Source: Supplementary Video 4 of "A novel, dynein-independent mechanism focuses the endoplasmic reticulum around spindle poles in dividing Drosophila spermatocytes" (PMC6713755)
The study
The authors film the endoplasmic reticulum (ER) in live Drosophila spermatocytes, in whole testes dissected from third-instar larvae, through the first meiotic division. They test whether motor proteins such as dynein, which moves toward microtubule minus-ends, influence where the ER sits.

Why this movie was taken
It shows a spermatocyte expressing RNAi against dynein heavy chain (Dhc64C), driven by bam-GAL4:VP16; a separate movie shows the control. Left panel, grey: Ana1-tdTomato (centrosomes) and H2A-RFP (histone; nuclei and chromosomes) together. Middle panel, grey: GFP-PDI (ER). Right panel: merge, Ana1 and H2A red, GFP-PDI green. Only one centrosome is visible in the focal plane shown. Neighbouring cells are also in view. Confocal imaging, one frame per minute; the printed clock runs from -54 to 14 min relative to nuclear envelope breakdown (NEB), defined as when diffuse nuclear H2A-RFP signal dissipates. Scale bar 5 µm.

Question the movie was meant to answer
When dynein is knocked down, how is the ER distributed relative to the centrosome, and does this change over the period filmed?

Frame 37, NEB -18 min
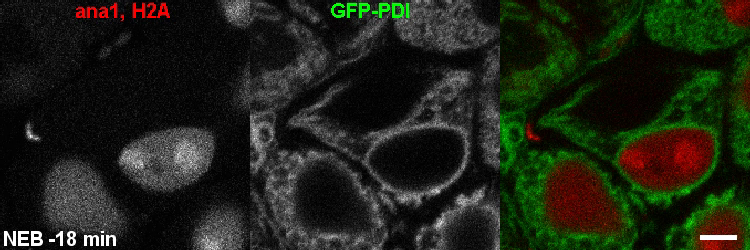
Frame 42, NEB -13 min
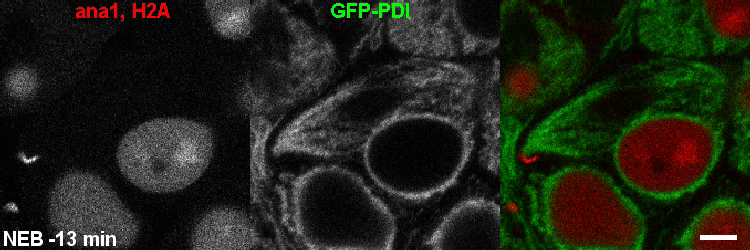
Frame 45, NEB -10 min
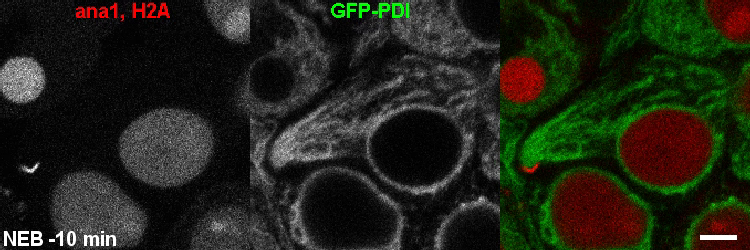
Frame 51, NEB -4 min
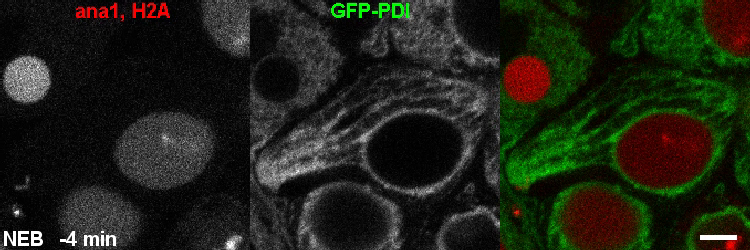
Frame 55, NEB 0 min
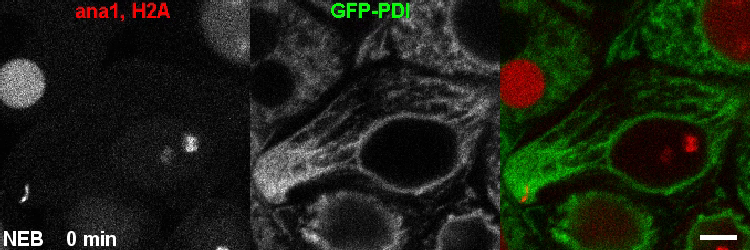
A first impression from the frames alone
ER still forms a dense cap on a centrosome that never docks to the nucleus after dynein heavy chain knockdown. Seen: the wedge reaches Ana1 by -18 min, becomes a rounded cap by about -11 min and persists to 14 min, while Ana1 remains roughly 11–12 µm from the envelope. The signal builds over successive frames before NEB. Inference: centrosome docking and ER recruitment are separable. Recruitment to a minus-end-rich site without normal dynein implies a different minus-end motor, direct ER attachment to microtubules or microtubule-end behaviour, or residual dynein.

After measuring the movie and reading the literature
Dynein knockdown: ER still gathers at stranded centrosomes
In both of the two filmed fly sperm-forming cells with reduced dynein, the endoplasmic reticulum still moved to a centrosome left at the cell edge as division began; this is the main published result of the paper the movie comes from.

What could not be tested comes first. No movie shows a dynein null, and knockdown was measured only in whole larvae, leaving about 23% of the mRNA. Complete independence from dynein is therefore not shown here, and the mechanism is untested by these movies.

What is seen: in this one knockdown cell, ER gathers at a centrosome that does not come in to the nucleus. ER signal within 4 µm of Ana1 (95th percentile) rises from 67 at -23 min to 123 at -18, 163 at NEB and 189 at +14, while mean panel brightness goes only from 31 to 42. The centrosome stays 10.8-14.1 µm from the nucleus. In the control movie the same measure falls from about 10 to 2.5 µm by NEB, though it later returns to 4-5 µm. Ana1 is at the outer edge of the ER tip when the front arrives and inside it only near NEB; this is one plane, with weak Ana1 just before NEB.

The other knockdown movie repeats it, making 2 of 2 cells. With a different ER marker, the local value rises from 34-67 before -20 min to 176-184 by -12 to 0, with the centrosome 12.3-13.2 µm from the nucleus at -8 to 0, and ER lies along astral microtubules. After NEB that distance could not be measured, and by eye the cap later abuts the nuclear region. Both controls concentrate ER too, around centrosomes that approach the nucleus.

The reader's inference, that docking and ER recruitment are separable when dynein is reduced, is supported. Residual dynein remains possible; early ER exclusion from the centrosome, the stranded centrosome and the matching NudE knockdown argue against it.

None of this is new. It is the title claim of the source paper. Figure 3b shows this cell and the video legend points to the movement. The authors measured five cells per genotype: late-interphase ER ratio 0.27 against 1.60, metaphase ratios not different. They also tested colchicine, Ncd and Klp61F, including double knockdowns, and left open the same options the reader listed.

Elsewhere, dynein inhibition in fly embryos also spares ER at spindle poles, while RTN4 enrichment at mitotic centrosomes in another system needs dynein.

Verdict: real, correctly read, already published; low value as a fresh lead.

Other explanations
1) Residual dynein suffices for M-phase ER transport but not for docking. For: partial knockdown, not measured in spermatocytes. Against: the same cells exclude ER from centrosomes in late interphase (0.27, n = 5), final enrichment equals control, NudE RNAi matches. Deciding test (null or stronger depletion) is absent and cannot be run here. About 0.12.
2) Ncd. Against: ncd RNAi, ncdD and ncd + Dhc64C RNAi keep it, n = 5 per RNAi condition; ncd mRNA falls only about 55% and ncdD was not combined with dynein loss in the text read. About 0.03.
3) Klp61F poleward force. Against: single and double RNAi, n = 5 each. About 0.02.
4) Unknown minus-end motor, or passive attachment carried by tubulin flux: versions of the best explanation, undecided by the authors and untestable here.
5) Focus or display artefact. Against: gradual rise, small global change, second marker. Below 0.02.

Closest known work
Nearest: PMC6713755 (source, opened): same cell, same observation, same conclusion, with the suggested Ncd test done. Nothing of the finding is left as new.
PMC6932760 (opened in passages): ciliobrevin D in fly embryos; Rtnl1-marked ER still reaches spindle poles and off-spindle sites attributed to free centrosomes. Same conclusion; differs in cell type and in using a drug.
PMC4554919 (opened in passages): ER partitions with astral microtubules in spermatocytes and fails in asl mutants; no dynein test in the passages read.
PMC317275 (opened in passages): in asp spermatocytes, centrosomes left at the plasma membrane sit at tips of phase-dark membrane protrusions; no ER marker, no dynein knockdown.
PMC13337110 (opened in passages): contrary case, RTN4 enrichment at mitotic centrosomes needs dynein, in another system.

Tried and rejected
Unseeded centrosome tracking jumped to a neighbour's centrosome and to chromatin; replaced. Automatic nucleus choice after NEB gave false 1-2 µm distances; replaced by seeding, where threshold 40 still leaked at +6 and +8, so 30 was used. First Video 3 track drifted off the centrosome at +2 to +16 min; redone with a fixed window. The two Video 3 tracks disagree on the innermost ring at -16 and -12 (46-64 versus 133-168) because the brightest tubulin is spread along the aster, so only the 4-µm value is used. Video 3 nucleus distance: failed in most frames at or after -20. Display brightening or saturation rejected. Brightness was not compared between control and knockdown movies, as display scaling is unknown.

